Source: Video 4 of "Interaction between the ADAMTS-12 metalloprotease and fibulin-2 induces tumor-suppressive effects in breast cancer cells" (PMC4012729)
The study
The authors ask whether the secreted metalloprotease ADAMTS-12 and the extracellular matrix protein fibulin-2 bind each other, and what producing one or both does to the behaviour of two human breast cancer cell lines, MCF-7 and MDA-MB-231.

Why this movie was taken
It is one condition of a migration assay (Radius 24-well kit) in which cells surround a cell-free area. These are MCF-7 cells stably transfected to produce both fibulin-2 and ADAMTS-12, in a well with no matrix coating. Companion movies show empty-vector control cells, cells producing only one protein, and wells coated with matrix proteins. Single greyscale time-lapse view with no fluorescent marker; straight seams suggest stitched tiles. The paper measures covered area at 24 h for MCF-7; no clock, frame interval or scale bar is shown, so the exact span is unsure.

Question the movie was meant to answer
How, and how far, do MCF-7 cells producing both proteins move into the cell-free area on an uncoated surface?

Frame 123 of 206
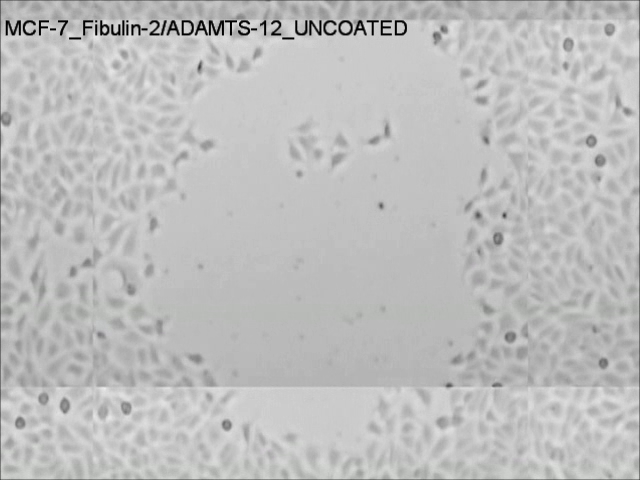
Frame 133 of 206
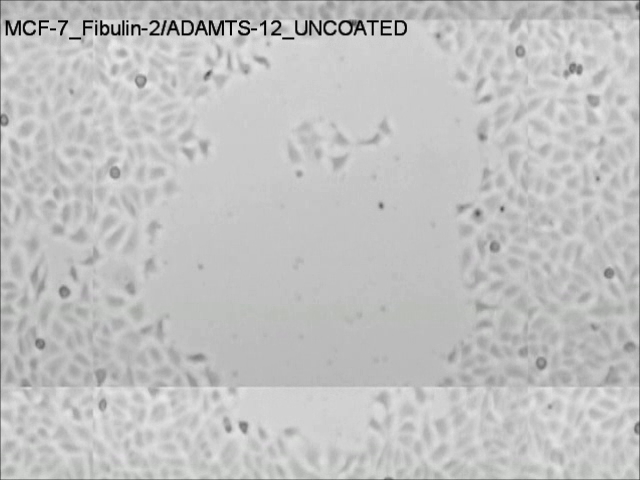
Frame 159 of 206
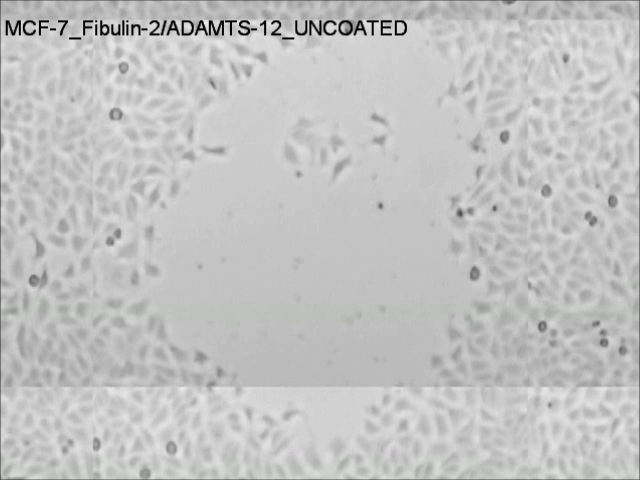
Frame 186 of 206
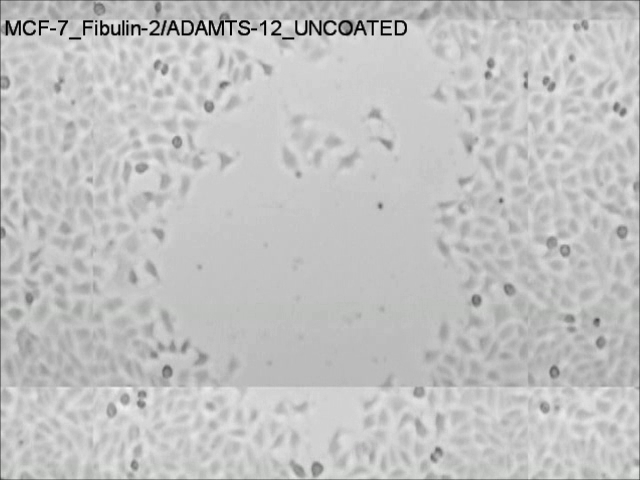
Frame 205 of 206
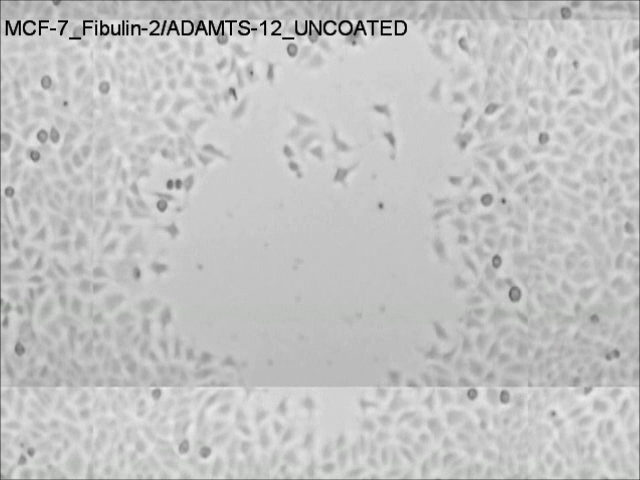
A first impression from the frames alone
A living edge cell divides while carrying a dark body; one daughter inherits most of it and it fades to a pale ring. Seen: the dark body is compact and unchanging for tens of frames. The cell around it then darkens and rounds (146, 152) and splits (158) into a darker and a paler daughter. The dark material loses contrast (164 to 175) and from about 181 to 199 only a pale ring with a crescent remains. Throughout, the neighbouring smaller dark body stays black, so the fading is not a general focus or exposure change. Inference: the body was inside the cell, was partitioned unequally at mitosis, and was degraded only afterwards, as in engulfment or entosis. Before division it persisted from about frame 30 with little fading, so division or a change of carrier may have preceded its breakdown. An attached corpse that loosened or lost contrast is still possible.

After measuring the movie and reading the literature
Dark body passes to one daughter, then fades
In one filmed case, a breast cancer cell at the edge of a gap divided while carrying a dark lump, possibly a dead-cell remnant, and the lump then faded to a pale ring beside one daughter cell; the film cannot show that the lump was inside the cell, that it was digested, or that division caused the fading.

First, what could not be tested. There is no membrane, lysosome or death label and no focus stack, so whether the body was inside the cell, was a corpse, or was digested is inferred. There is one event.

What happens. On the right flank a compact dark body sits in or on a margin cell. I followed it from frame 30, and less securely from a dark object present at frame 1. It travels about 60 pixels with the advancing cell. At 145-147 the carrier darkens and rounds into a smooth disc with the body as a darker off-centre sector; at 157 it splits. The paler daughter soon loses contrast. The darker side keeps a compact spot that falls from 108 at frame 159 to about 30 by 192, through a crescent to a pale ring. The observation is confirmed, with corrections: the body was only roughly constant before division, dipping at 117-132, and every third frame is a copy.

Optics or ordinary division? The smaller body nearby and fixed debris keep their contrast, so no global change explains it; a local change of height remains possible. Nineteen other rounded cells lose darkness faster, but that reference is biased low by the detection threshold and not aligned to the split, and isolated daughters in the control movie stay dark for long.

Inside? In the ADAMTS-12 movie a dot on a dividing cell visibly sticks out; here the outline stays smooth. Against this, a dot fixed to the dish looks intracellular when cells round over it, and here the ring hardly moves after the split. I put internality at about 55%.

Repeat. Of four moving dark bodies that rode with rounding or dividing cells, one of four faded, and none in the five other movies opened. This count speaks against a rule that division triggers breakdown. The event cannot be linked to the expressed proteins.

Explanation. The likeliest account is uptake of a dead-cell remnant by a tumour cell, inheritance by one daughter and digestion. A single object going to one daughter is what chance gives.

Known work. The passages, figure and supplement text I read from the source paper concern covered area and do not mention this. Mitotic cells holding engulfed dead cells (PMC7864402), adherent MCF-7 cell-in-cell formation with degradation (PMC5505699) and all-to-one inheritance of phagocytosed cargo (PMC2535564) are in print. What is left is one filmed sequence combining them, of low interest without labels.

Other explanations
1) Corpse attached above or beneath the cell, then flattened, shifted in height or broken up (about 30%). For: external dot on a dividing cell in other3, dish-fixed dot in other5, ring within about 2 px after the split. Against: it moved with its carrier for over 100 frames; no protrusion or floating away seen. 2) Local focus change (about 10%, can combine with others). For: a defocused refractile sphere also gives a ring. Against: smooth decay over about 20 unique images while the body 30-40 px away is unchanged. 3) The dark daughter itself dies and the ring is its ghost (about 10%). For: that daughter never clearly spreads. Against: the dark spot predates division by over 100 frames; no blebbing visible at this resolution. 4) Slow flattening of an ordinary daughter (about 5%). For: isolated daughters in the control movie keep contrast around 70-80 for many frames, and my 19-event reference is biased low. Against: a compact spot was there before mitosis and ends as a ring. 5) Compression, duplicate frames, seam or exposure (under 2%): controls stable, seam not at the division site.

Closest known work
Nearest: PMC7864402 (opened, passages): adherent cells take up dead cells in all cycle phases, more towards G2, and mitotic cells contain engulfed necrotic cells. Same: dead material in a mitotic non-professional phagocyte. Differs: BEAS and HEK293 cells, added dead cells; passages read follow no corpse into daughters. PMC5505699 (opened, passages): adherent MCF-7 mitosis-linked entosis, inner cells mostly die and are degraded, host division can be disrupted. Same cell line; there the dividing cell is mainly the inner one. PMC2535564 (opened, passages): time-lapse of macrophage-like cells passing yeast or beads to daughters; all-to-one or by chance. Same inheritance, different cells and cargo. PMC9818278 (abstract only): breast cancer lines take up their own kind. PMC1750924 and PMC1750936 (abstracts only): aggregates inherited by one daughter. Left as new: only the filmed sequence, in one MCF-7 cell, of carried body, division, then fading beside one daughter.

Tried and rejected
Duplicate frames removed, event unaffected. Global focus or exposure rejected by second body and debris. Ordinary daughter flattening judged unlikely from 19 automatically chosen roundings, but that reference is biased low and not aligned to the split. Automatic search for compact dark tracks of 40 frames or more found both bodies and debris as positive controls and no second fade-to-ring; most hits were spread or rounded cells; in the collagen control only the nine darkest of ten tracks of 36 frames or more were shown. A check returned nothing and a check stopped on an error after the reference set; both redone (21, 36). The stationary other5 dot was rejected as a repeat. Any link to fibulin-2/ADAMTS-12 cannot be tested from one event.

